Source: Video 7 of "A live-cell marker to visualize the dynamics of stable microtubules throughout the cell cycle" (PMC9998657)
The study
The authors introduce StableMARK, a fluorescent rigor (non-walking, tightly binding) mutant of the motor kinesin-1, as a live-cell marker intended for long-lived microtubules, and use it to examine these microtubules in cultured cells.

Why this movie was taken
To probe whether long-lived microtubules are protected only at their plus-end or along their length, microtubules near the nucleus of a living human U2OS cell were cut with a pulsed 355 nm laser moved along a line. The cell expresses StableMARK (tagged with two mNeonGreen copies; it decorates microtubules in speckles) and mCherry-tubulin (all microtubules). Two panels show the same region in inverted contrast (dark = signal): left appears to be StableMARK and right mCherry-tubulin, though the panels shown are unlabelled. Spinning-disk confocal, 2 frames per second. The printed clock runs from -1.0 to 7.5 s; zero is presumably the cut. In the matching figure a purple mark shows the cut. No scale bar is visible.

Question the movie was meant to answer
What happens to the newly made microtubule ends after the laser cut, on microtubules with and without StableMARK?

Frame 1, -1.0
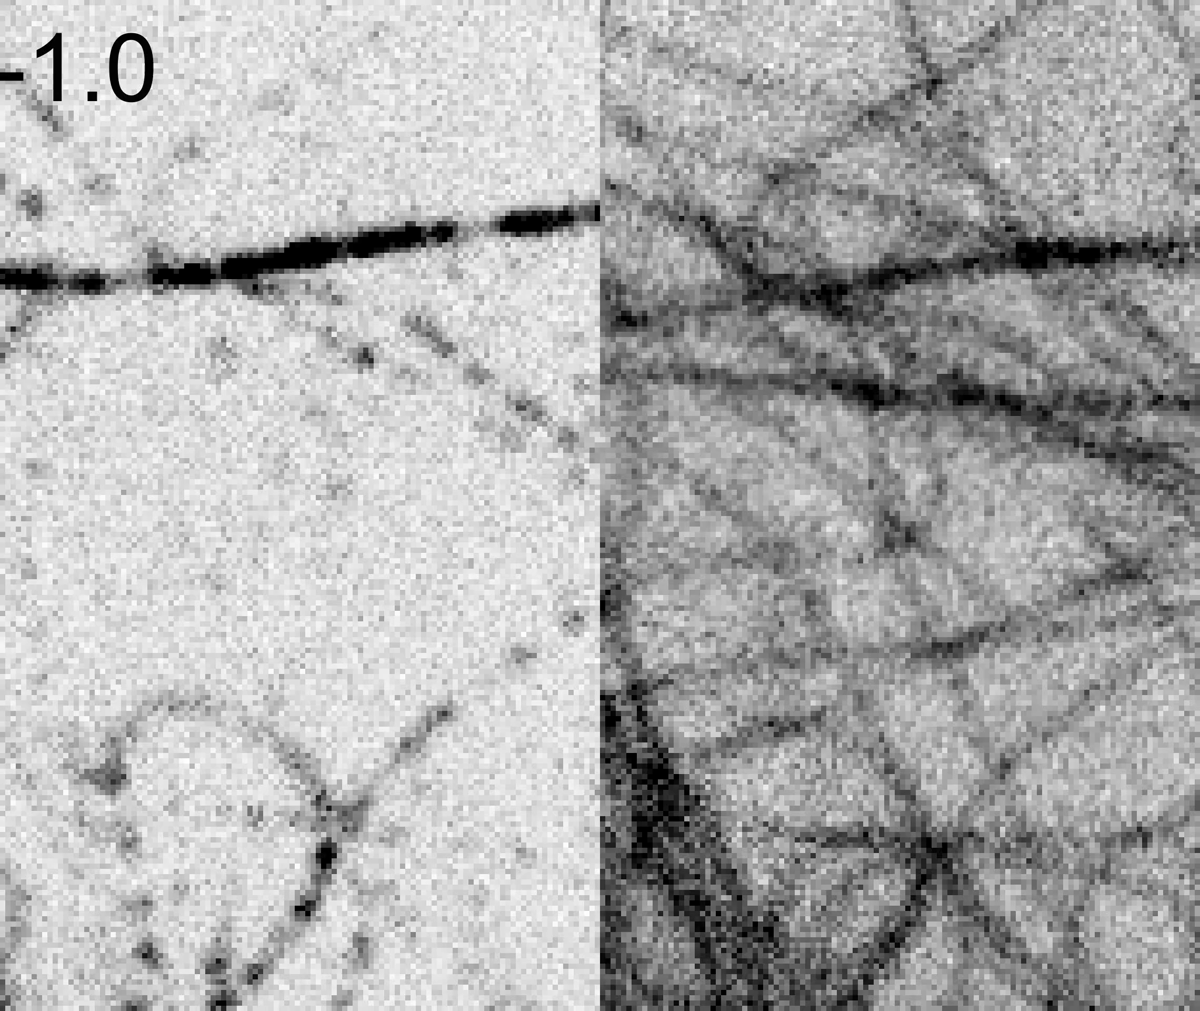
This U2OS cell holds two microtubule populations in the same cytoplasm. Microtubules are tubes of GTP-loaded tubulin that hydrolyse to GDP after assembly. The GDP lattice is strained, and a cap at the growing plus-end normally holds it together. From other work, cutting an ordinary microtubule exposes an uncapped plus-end that usually shrinks within seconds, while the new minus-end is comparatively stable. Long-lived microtubules resist depolymerisation, but whether through a protected tip or along the lattice is the question here: a cut bypasses the original tip and tests the shaft itself.

Before the cut, the network is intact. mCherry-tubulin reveals a dense, crossing mesh, whereas StableMARK picks out only a few members. One long, nearly straight microtubule, or possibly a tight bundle, carries heavy StableMARK with short gaps, and fainter speckles mark some others, including a curved one lower down. Just beneath the heavily decorated track, a tubulin-rich track of similar strength has little or no StableMARK, so it offers a neighbouring comparison. StableMARK therefore does not simply follow tubulin amount. One caution is that rigor kinesin can itself stabilise lattices at high occupancy, so the marker might contribute to any resistance seen on the strongly labelled track.

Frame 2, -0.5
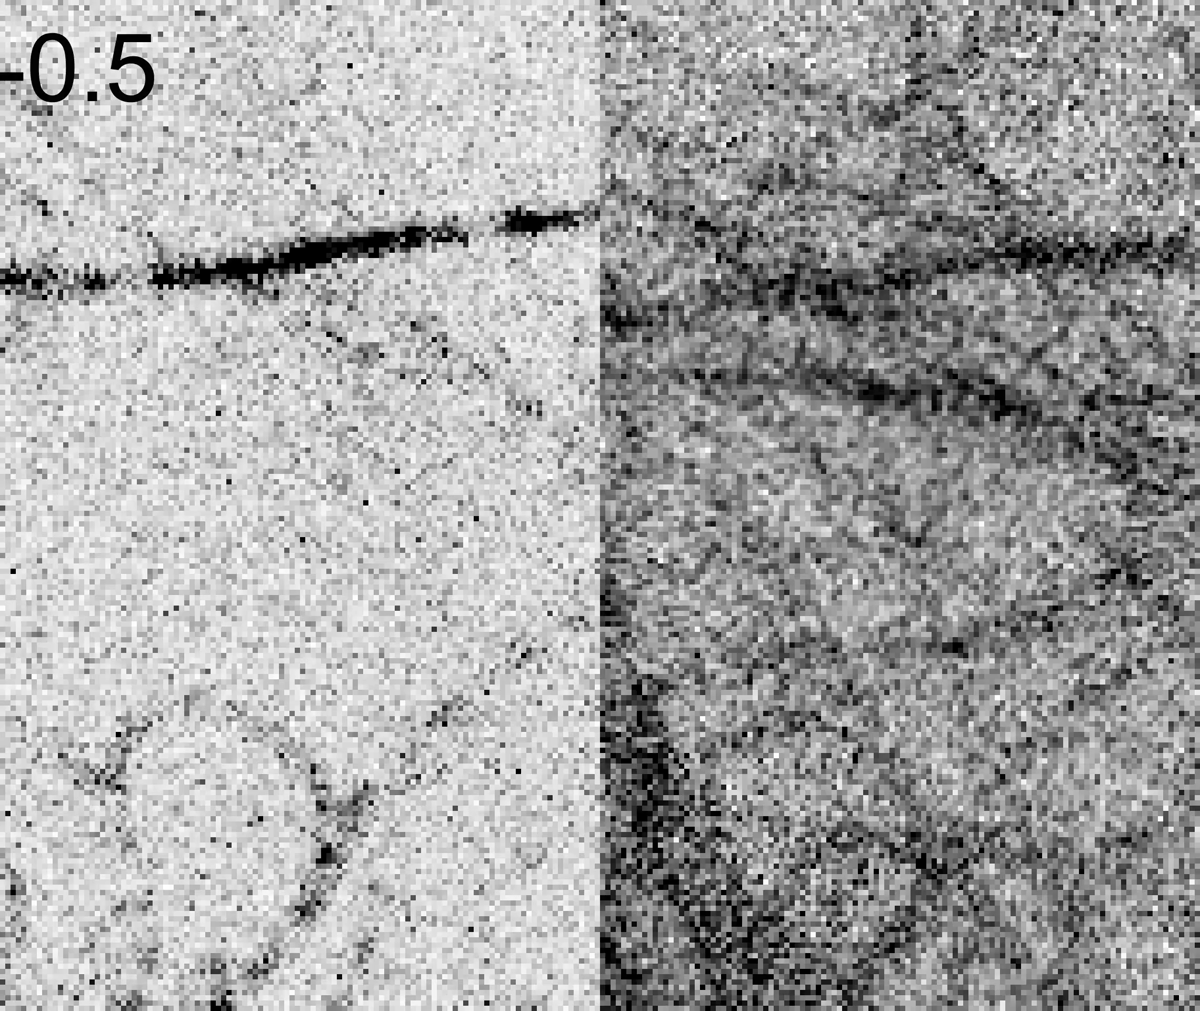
The network is still intact and no microtubule has visibly been cut. The heavily decorated track keeps its course, and its StableMARK segments and gaps stay in the same places. This fits rigor motors locked onto the lattice rather than walking, although half a second is a short test: wild-type kinesin-1, at somewhat under 1 µm/s in other work, would move only a few hundred nanometres.

The neighbouring tubulin-rich track with little StableMARK is also continuous, and the StableMARK-marked curve lower down holds its shape. Thin mCherry-tubulin microtubules and weak StableMARK speckles are harder to follow, but both channels became grainier across the whole region, so this is lower signal-to-noise, not depolymerisation. Real shrinkage would run inward from individual ends, and could not clear so many microtubules at once in half a second. From here on, the loss of a faint microtubule will be weaker evidence than a gap opening in one of the two strong tracks.

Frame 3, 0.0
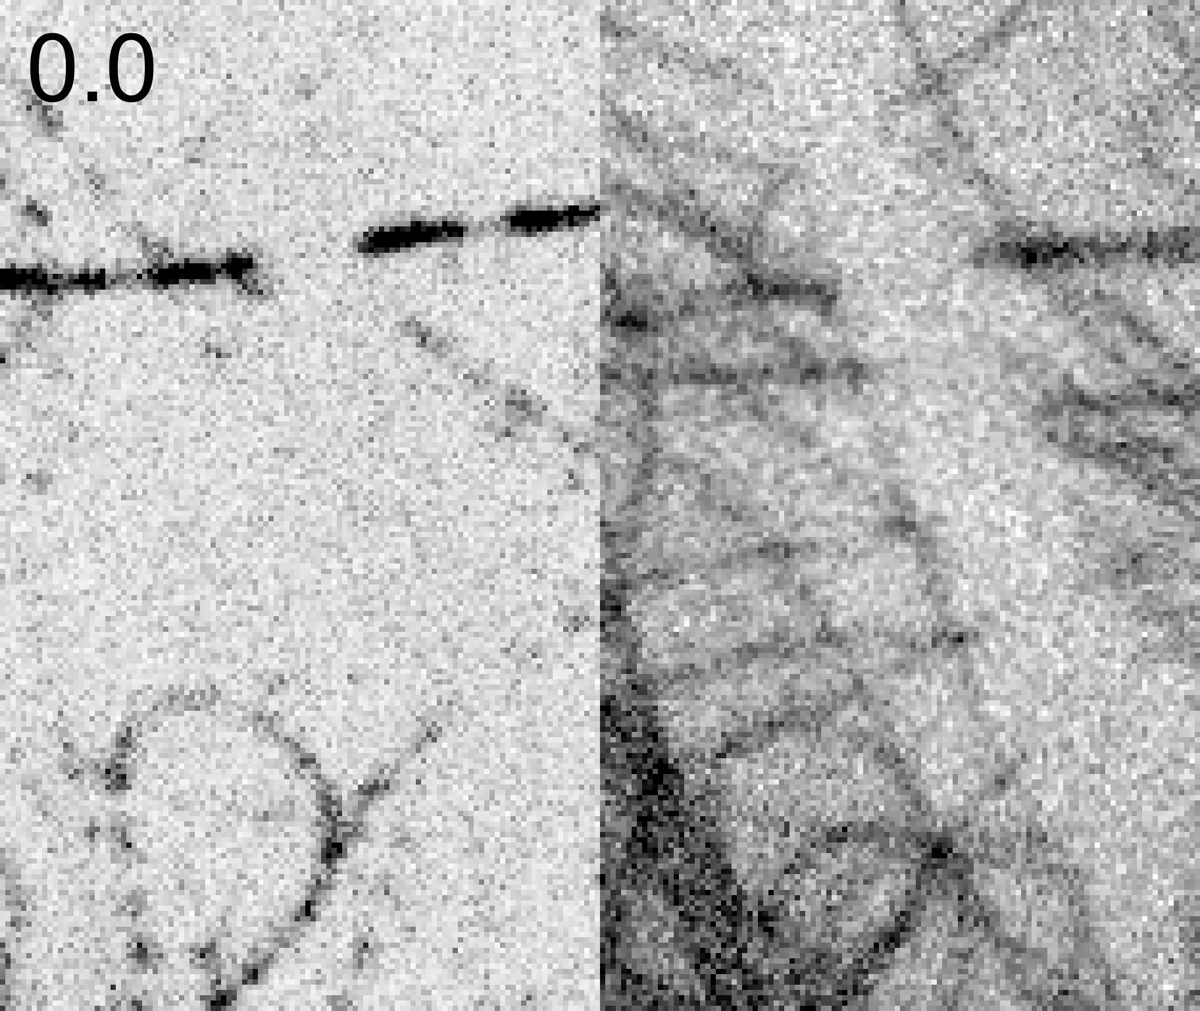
The laser has now severed the network along a line, giving both strong tracks new ends. The StableMARK-rich track has lost a stretch of about 1.3 µm (scaled from the optical width of a microtubule), and mCherry-tubulin is missing there too, so this is not just rigor motor knocked off an intact lattice. A small StableMARK stub beside one tip lies where a sparsely marked microtubule diverged before the cut. Lower down, the straight, sparsely speckled microtubule that crosses the curved one has also been cut: tubulin beyond its stub is gone, though a distal speckle remains.

The largest losses are in unmarked lattice. Thin microtubules that crossed the corridor have disappeared over 2 µm or so beyond it, and the gap is wider in the poorly marked neighbour than in the heavily marked track. Fast shrinkage from new ends is one explanation. Diffuse tubulin in the corridor is also dimmed, however, so bleaching and uneven damage contribute, and whether the ends move will be the better test. The curved StableMARK microtubule itself persists.

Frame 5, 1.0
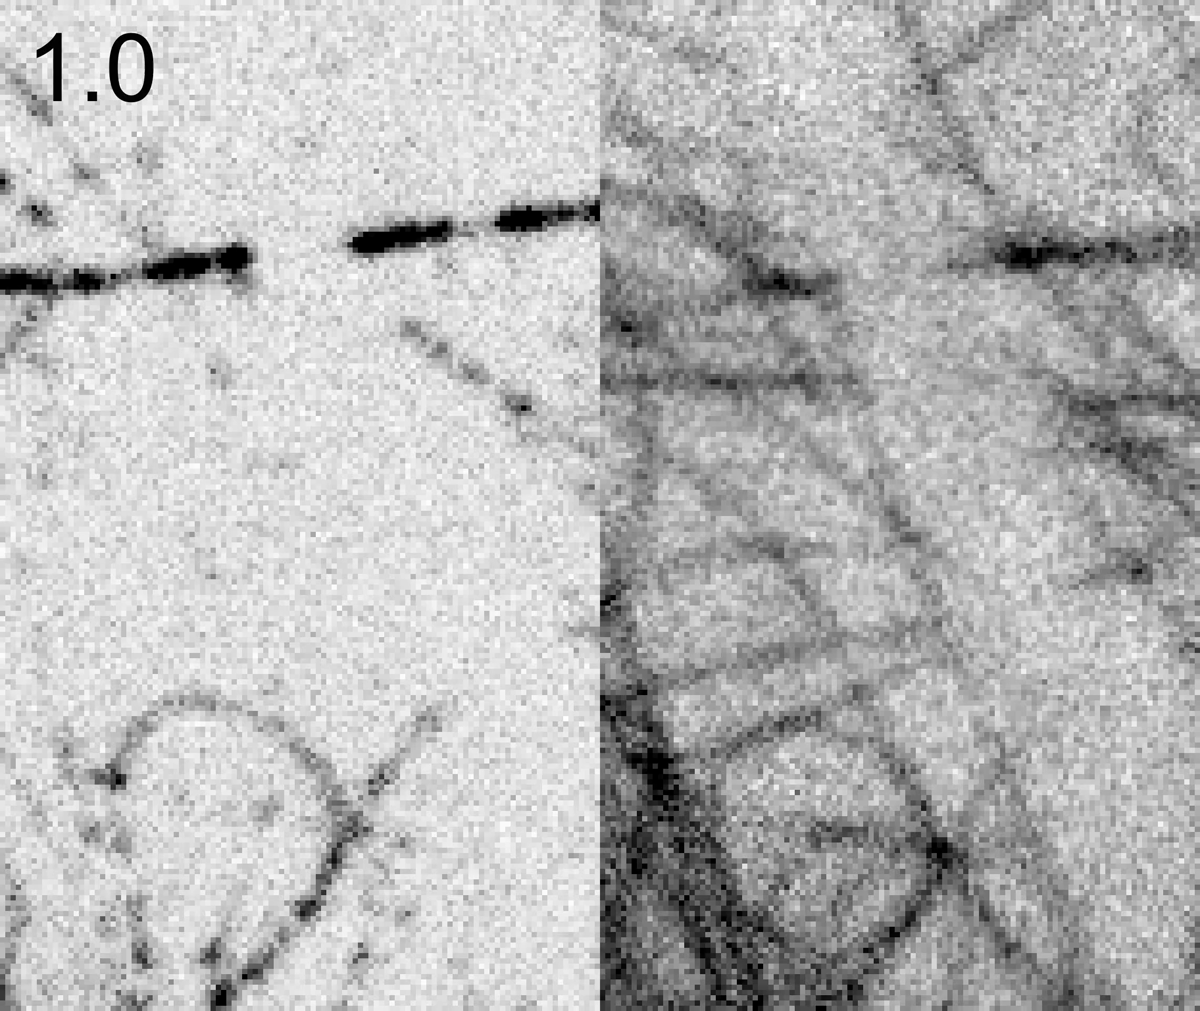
The cut is separating two behaviours within the first second. The heavily marked microtubule holds its length: the gap between its StableMARK ends is unchanged, although the two ends move a little in the same direction. One fragment edges toward the cut with its StableMARK pattern, so its shaft probably slid rather than regrew, through elastic relaxation, motor forces or cytoplasmic drift. A faint mCherry-tubulin tip on this fragment reaches no farther than its StableMARK end and does not establish regrowth. The sparsely speckled stub crossing the curved microtubule also keeps its end.

Unmarked lattice is starting to go. Lower along the corridor, a thin microtubule cut by the laser has its end at the corridor's edge at 0.5 s and has drawn back a few tenths of a micrometre by 1.0 s, as an uncapped GDP lattice would. The poorly marked neighbouring track shows no clear retraction at either stump, so its wider gap at the cut was not followed by immediate collapse. Diffuse tubulin is refilling the corridor, which fits free dimers diffusing into a bleached zone, while the gap in the heavily marked shaft stays open.

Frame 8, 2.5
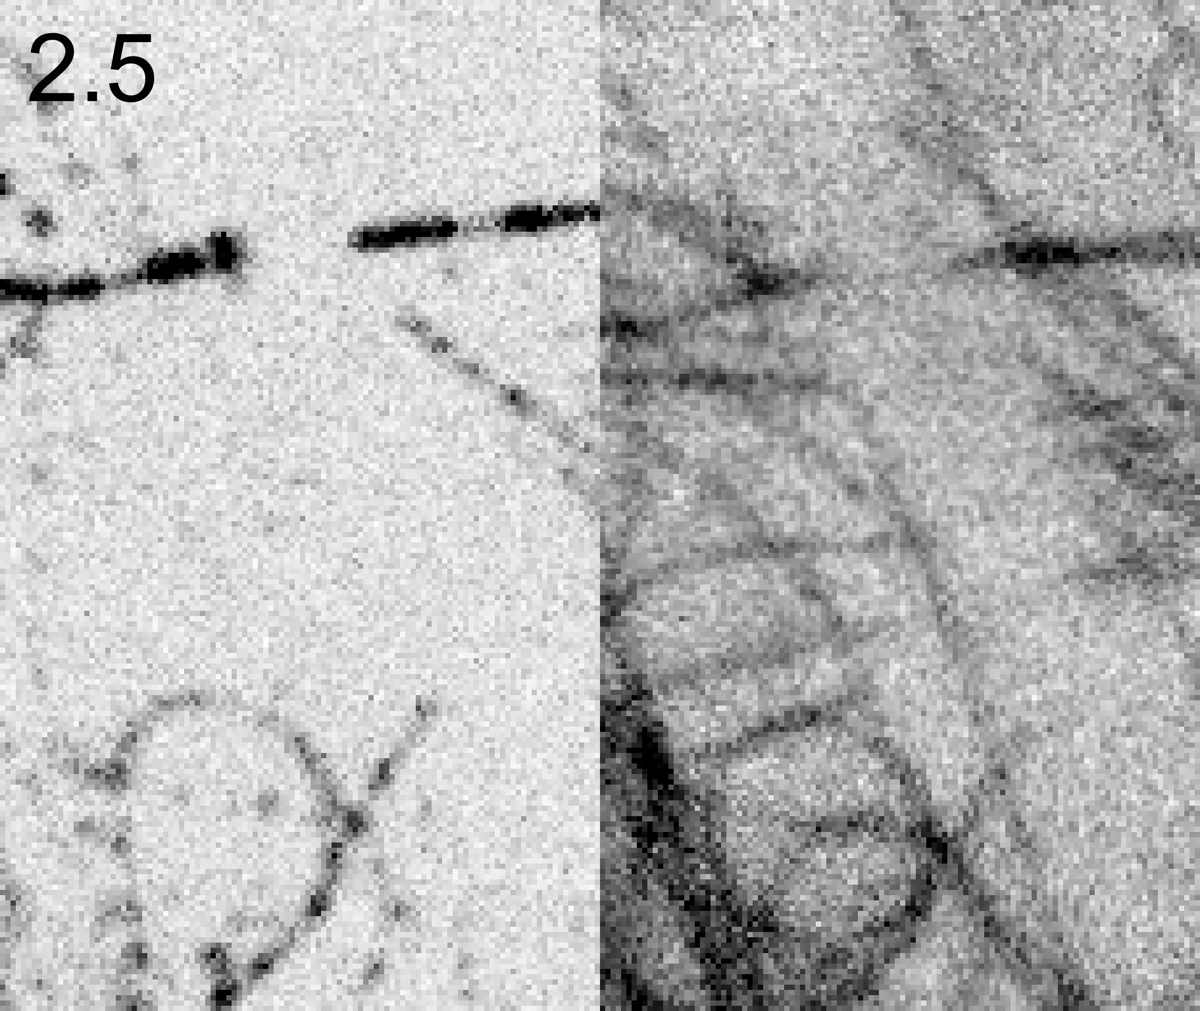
StableMARK-decorated shafts are still resisting depolymerisation 2.5 s after losing their original tips. Both ends of the heavily marked track stay close to where they were, with speckles persisting behind them. One cut end tilts as the shaft behind it shifts, as a freed, elastic microtubule would. The marker's end on the other fragment lines up with the faint mCherry-tubulin tip, so that tip is probably the cut shaft itself. The sparsely speckled stub also holds, but the distal speckles beyond its cut have gone by 1.5 s, so light decoration does not visibly protect that side.

Poorly marked lattice is shrinking in several places. The cut thin microtubule lower down has lost more than 1 µm since 1.0 s, and another thin one above the heavily marked track draws back by a similar amount. The neighbouring track behaves asymmetrically: one stump pulls back only slightly, while the straight strand across the cut loses its signal between 2.0 and 2.5 s. One possible reason is polarity, since a cut makes an unstable plus-end on one fragment and a more stable minus-end on the other.

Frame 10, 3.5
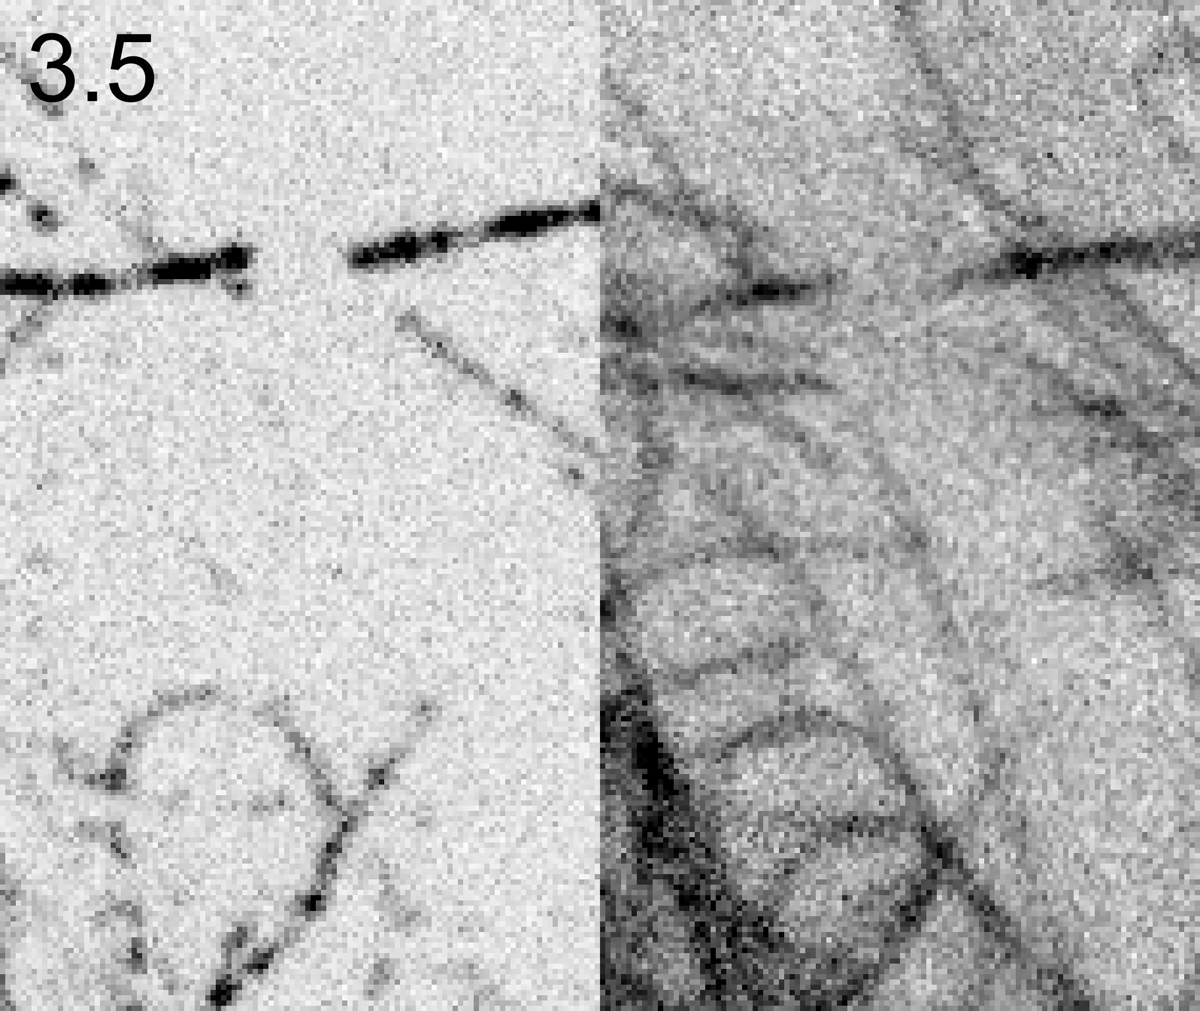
StableMARK-decorated shafts still show no progressive depolymerisation 3.5 s after the cut. Both fragments of the heavily marked track keep their ends, and the gap narrows slightly as one tip swings sideways and the other edges forward. These are shifts of existing shaft, so relaxation or motor forces explain them better than tubulin addition. The small StableMARK spur beside one tip, present since the cut, is now clearly separated from the main end. It lies where a sparsely marked microtubule diverged before the cut, so it is probably that microtubule's surviving stub. The speckled stub crossing the curved microtubule also keeps its end. A third sparsely speckled microtubule beside the corridor stays put too, but its visible marker ended there before the cut.

Unmarked microtubules keep shortening. The thin one lower down loses another outer portion, mostly in the first half-second. A slanting one that runs from beneath the neighbouring track toward the corridor now also draws back, losing roughly half a micrometre. The neighbouring track's near stump has not withdrawn further, so lack of marker does not guarantee collapse at every end.

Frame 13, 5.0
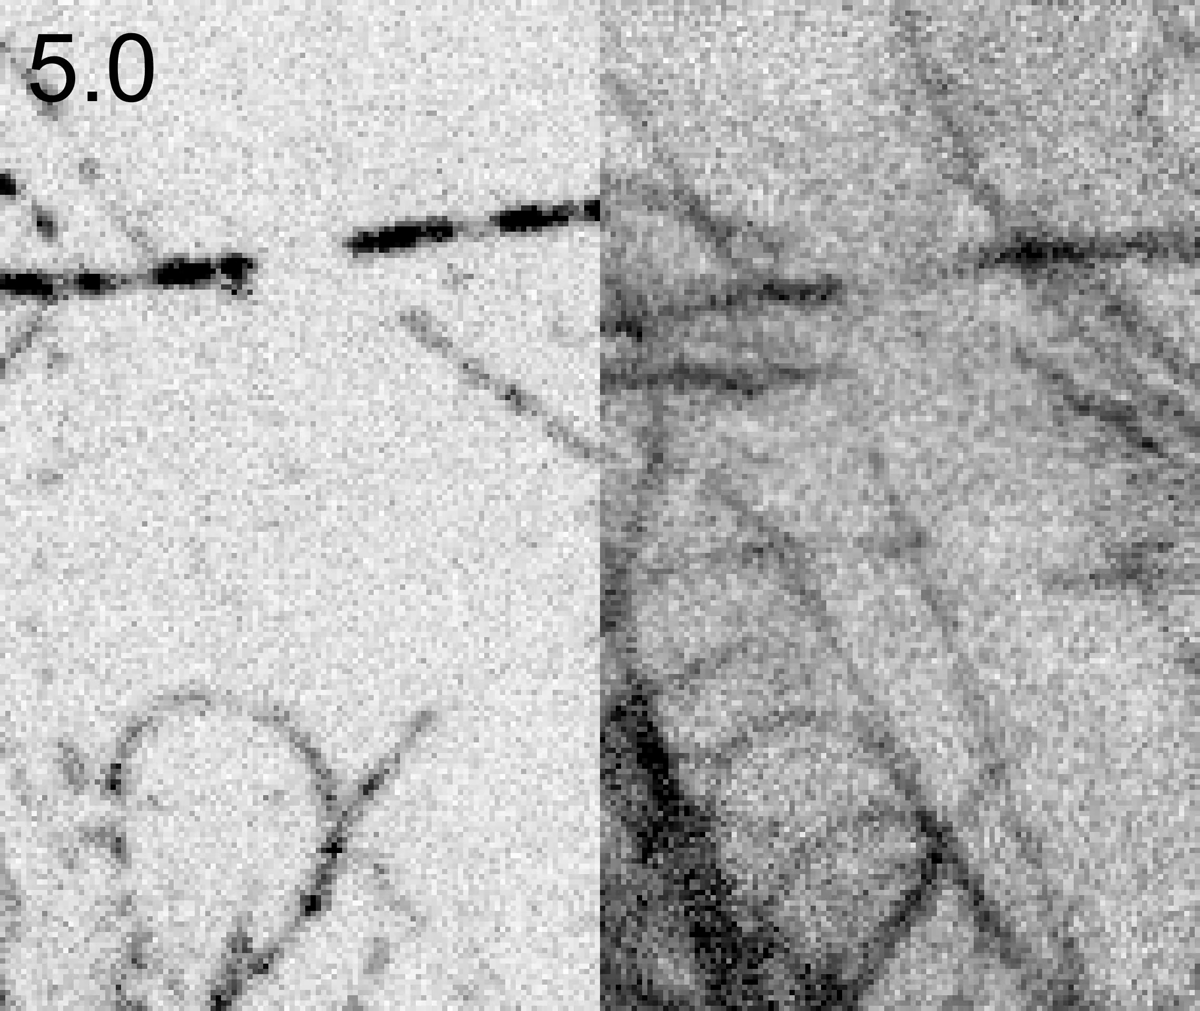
StableMARK-decorated lattice remains resistant 5 s after the cut. Both fragments of the heavily marked track keep their ends, with gap width almost unchanged, while their tips drift sideways in opposite directions and lose alignment. Two pieces moving independently fit severed, flexible shafts. The spur persists beside one tip, and the sparsely speckled stub crossing the curved microtubule holds its end.

Microtubules with no clear StableMARK tell a different story. The one slanting away beneath the neighbouring track shortens in every frame, its end travelling back toward that track at roughly 0.7 µm/s until little is left. The thin microtubule lower down also shortens further. An end that recedes while the remaining shaft stays visible is what depolymerisation of an exposed GDP lattice should look like, and is better evidence than fading: the tubulin arch also dims while StableMARK still traces it continuously.

The neighbouring track's near stump shows no sustained retreat, so this poorly marked lattice survives although the strand across the cut was lost. It may end in a stable minus-end, be bundled or be protected by other factors.

